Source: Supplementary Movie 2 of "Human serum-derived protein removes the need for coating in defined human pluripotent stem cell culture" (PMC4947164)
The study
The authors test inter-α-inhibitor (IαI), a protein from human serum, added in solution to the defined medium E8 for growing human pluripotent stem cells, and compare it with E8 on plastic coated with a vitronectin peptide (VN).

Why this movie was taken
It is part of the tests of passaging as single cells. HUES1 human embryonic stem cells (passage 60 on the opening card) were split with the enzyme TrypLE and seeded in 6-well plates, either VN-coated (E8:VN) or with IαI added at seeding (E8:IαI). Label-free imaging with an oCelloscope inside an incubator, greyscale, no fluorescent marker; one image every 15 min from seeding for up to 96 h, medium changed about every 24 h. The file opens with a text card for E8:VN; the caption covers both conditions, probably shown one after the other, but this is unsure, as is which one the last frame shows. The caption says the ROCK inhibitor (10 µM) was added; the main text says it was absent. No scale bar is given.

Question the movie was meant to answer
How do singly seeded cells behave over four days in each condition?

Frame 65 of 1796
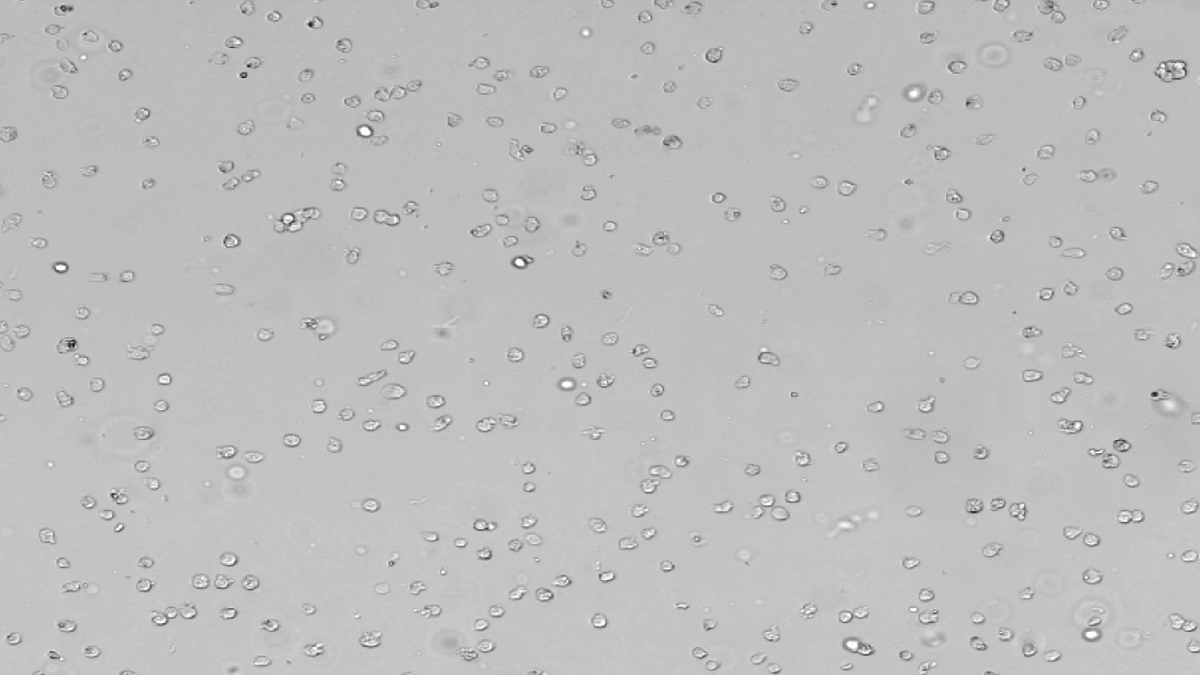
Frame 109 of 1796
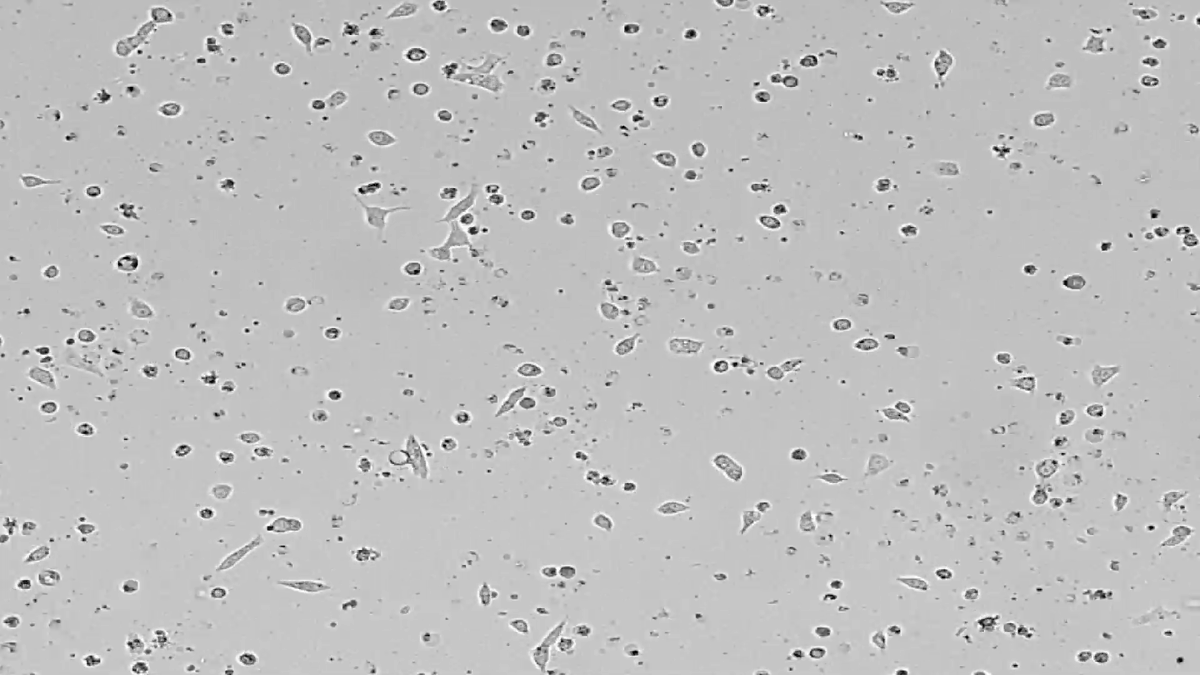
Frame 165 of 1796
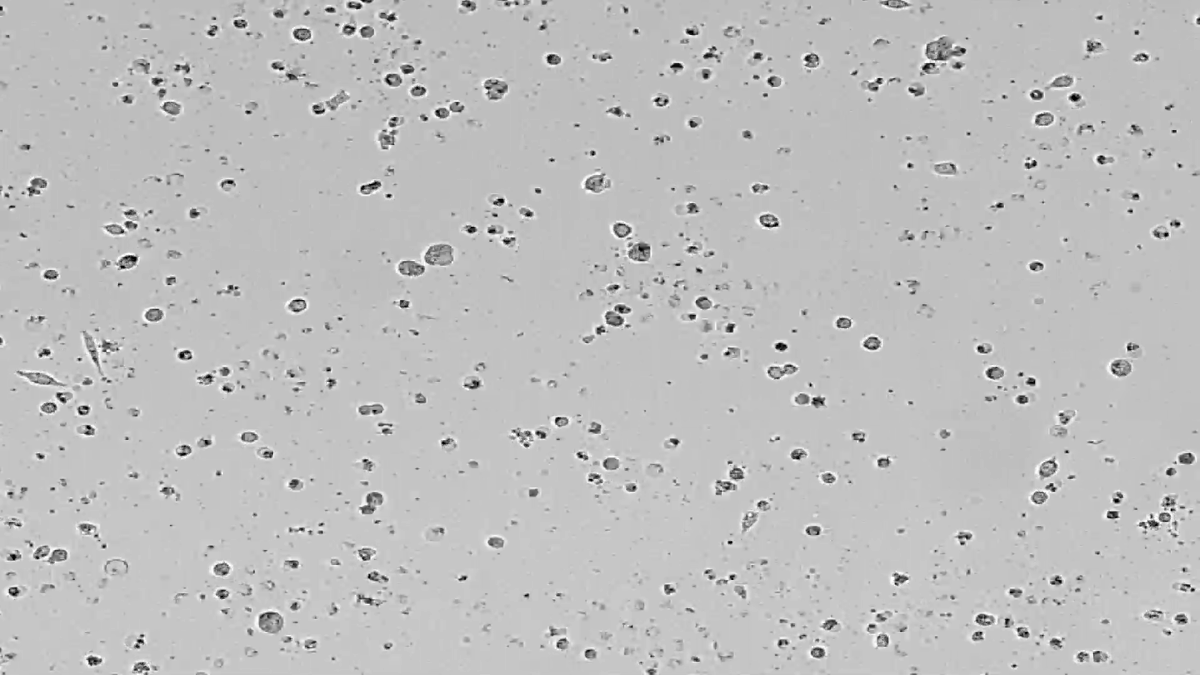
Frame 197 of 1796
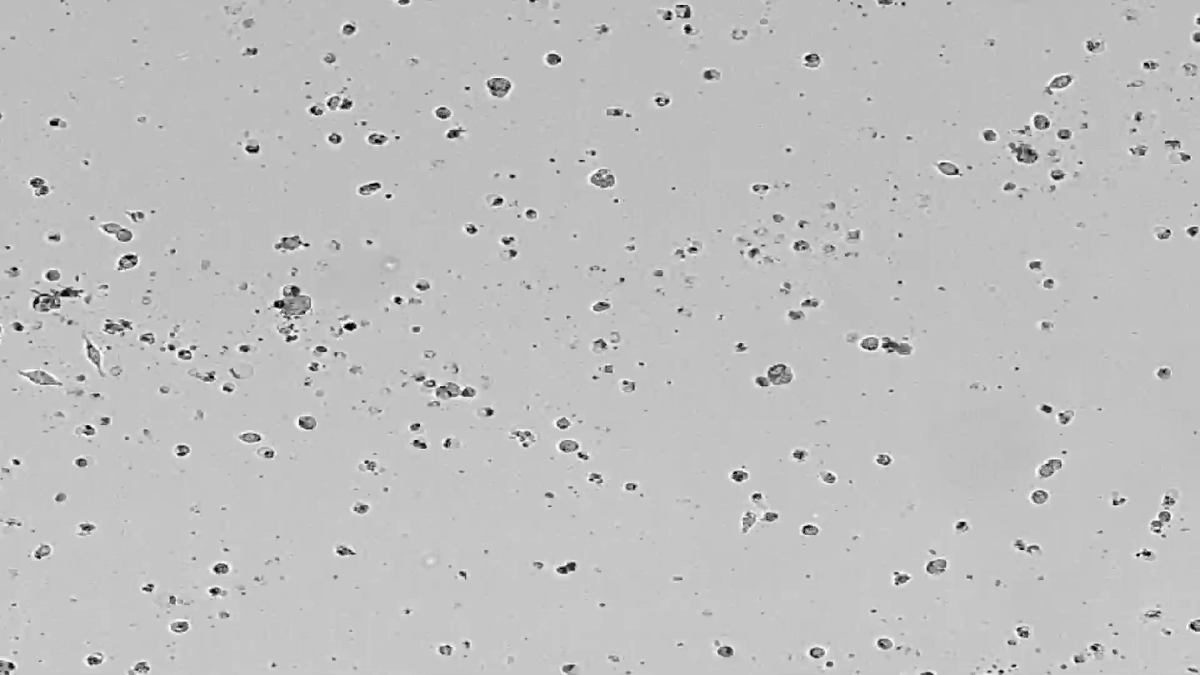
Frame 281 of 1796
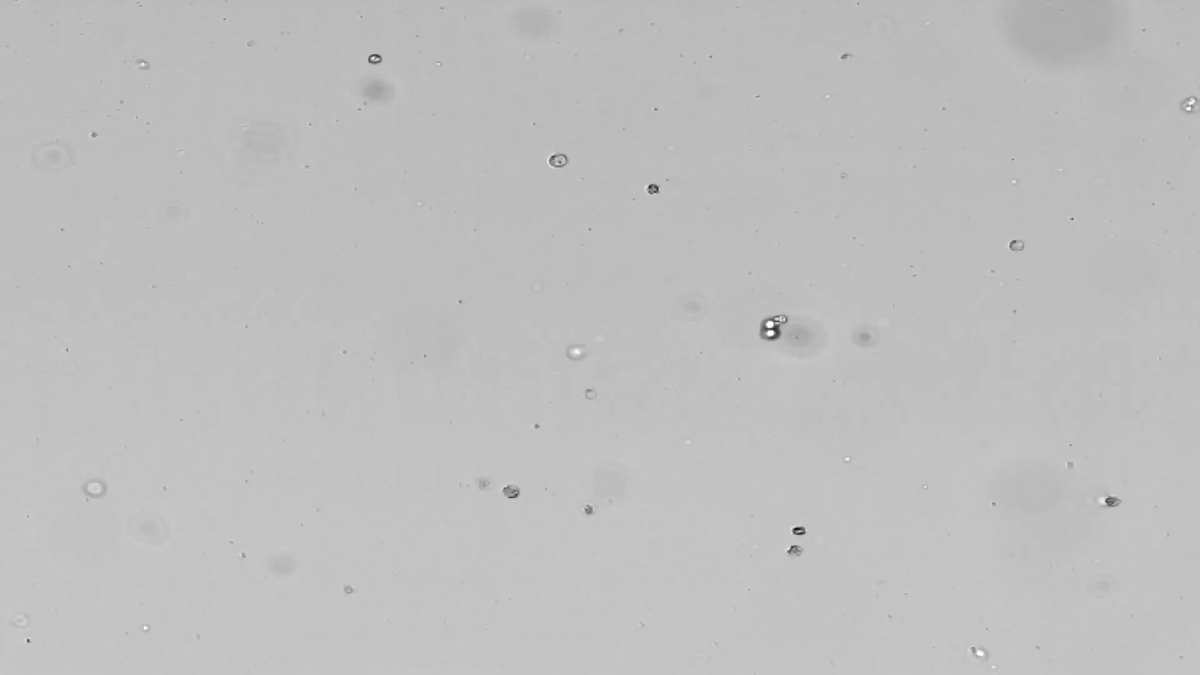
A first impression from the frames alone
The conditions diverge after first spreading, at maintenance of adhesion and survival, not at initial attachment. Seen: starting density and rounded shapes look similar at 65 and 961. Both fields soon contain many dead bodies plus a minority of spindle or triangular cells (109; 1025). Later, most VN cells have retracted (165), while at a similar elapsed time many IαI cells are still long or broad (1076) and remain so (1127). Established: early hESC death after dissociation is driven by actomyosin, and survival can depend on integrin signalling. Inference: IαI may act mainly on a later checkpoint (adhesion maturation, matrix secretion, YAP-type survival signalling) and not on initial grip or dissociation damage. There is one field per condition, and ROCK inhibitor use is uncertain; inhibitor wearing off is one alternative.

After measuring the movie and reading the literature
Stem cells spread alike, then vitronectin cells detach
In one filmed field each, single human stem cells spread in similar numbers for about four hours on a vitronectin coat or with the serum protein IαI, but all 11 vitronectin cells followed then rounded up or vanished while about 11 of 14 IαI cells were spread at 18 hours, which the source paper already says in words.

What cannot be tested comes first: nothing here identifies a cause, and there is one filmed field per condition. Later addition of IαI, TrypLE wash-out, matched plastic and replicate wells would be needed.

Human embryonic stem cells separated into single cells must grip a surface, spread, and stay spread. The first reader proposed that vitronectin (VN) and IαI cultures part company only after spreading. For these two fields, the description holds. Starting density is alike. At 3 h, 57 large pale objects lie in VN and 56 in IαI (interval for the difference -15 to 14); a difference is resolved from 6 h (37 vs 53), reaching 14 vs 60 at 18 h. Of cells followed from 3 h, 11 of 11 on VN rounded, broke up or left the window, most between 5 and 16 h; about 11 of 14 with IαI were spread at 18 h, some after rounding and spreading again. A small count on shuffled tiles agrees.

Some measures speak against a sharp split. Total pale area on VN does not fall until 13 h, and part of the gap before then is IαI gaining area. Elongation scores do not separate the fields early. Several picked objects were ghosts or debris (5 of 16 VN, 2 of 16 IαI), and the fate scoring was not blind.

The later-checkpoint interpretation is only partly supported. When a difference becomes visible is not when its cause acts. IαI is needed only at seeding, and debris is already looser in the VN field in the first hours (0.15 vs 0.48), unlike in the protease-free Movie 1 (0.67 vs 0.69). This fits carried-over TrypLE weakening the VN culture, and the paper shows that added TrypLE kills VN cultures but largely spares IαI ones (Supp. Fig. 6b). But plastic differs, vibration and convection are uncontrolled, and late Movie 1 values run the other way. Stronger integrin grip is as likely. YAP and focal adhesions were not examined. ROCK inhibitor wearing off is unlikely, since VN survival is very low even with inhibitor (Figs 2b, 3a); text and caption disagree on its presence here.

The authors already write that VN cells in this movie 'initially attach and spread' and then 'eventually lift off the plate and die', and Fig. 1a plots equal early adhesion. Attach-then-detach death is known on Matrigel (PMC6414319), and half of normal cells are lost by 12 h elsewhere (PMC4110749). What remains new is a rough time course. I score it low.

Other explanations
(1) The reader's distinct later checkpoint (adhesion maturation, YAP): FOR, similar spreading to about 4 h, and IαI cells that round can spread again (at least 3 of 14; VN 0 of 11). AGAINST, the time of visible divergence is not the time of action; IαI is needed only at seeding; early debris grip differs. No YAP or focal adhesion data. About 0.25.
(2) ROCK inhibitor wearing off: AGAINST, with ROCKi VN survival is still near zero at 4 days (Fig. 3a; below 10% in Fig. 2b), and loss precedes the first medium change. Text says no ROCKi, caption and Methods say 10 µM. About 0.1.
(3) Plastic: VN was coated on non-tissue-culture-treated ware, IαI used treated plastic; IαI-free cells on uncoated plastic do not survive (Fig. 2b at 0 µg/ml), so plastic alone is not enough; contributor about 0.2.
(4) Focus, density or drift: AGAINST, both first images defocused and later ones in focus, 241 vs 217 objects at start, shifts 0-3 px. About 0.03.
(5) Field or well variation: cannot be excluded from one field each, but replicate day-4 data agree (Fig. 3a, triplicate in three experiments). About 0.03.

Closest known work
PMC4947164 (source, opened): nearest; same observation in words, and day-4 outcome plotted; lacks only a time course. PMC6414319 (passages opened): single hESC on Matrigel; 12% bleb, attach, then detach and undergo apoptotic blebbing within 4 h; laminin-521 speeds attachment and reduces apoptosis. Same attach-then-detach death; different substrate, earlier, no IαI. PMC4110749 (passages opened): 50% of normal hESC alive at 12 h after plating, improved by ROCK inhibitor. Same time window; no IαI or VN comparison. Left as new: only a rough within-field time course and an unreplicated debris difference.

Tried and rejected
Total object number and elongation scores were insensitive (dead bodies dominate). Total pale area did not show VN loss before 13 h, so a sharp onset at 5 h was dropped in favour of a count difference resolved from 6 h. One script gave no output and was rerun in parts (replaced by 21, 22). Density, focus and drift rejected. Movie 1 as a repeat of single-cell spreading rejected (clumps). Early loose debris as a general property of VN not upheld in Movie 1; late Movie 1 values run the other way. Searches for residual TrypLE with VN and for IαI with YAP in human cells gave nothing closer.

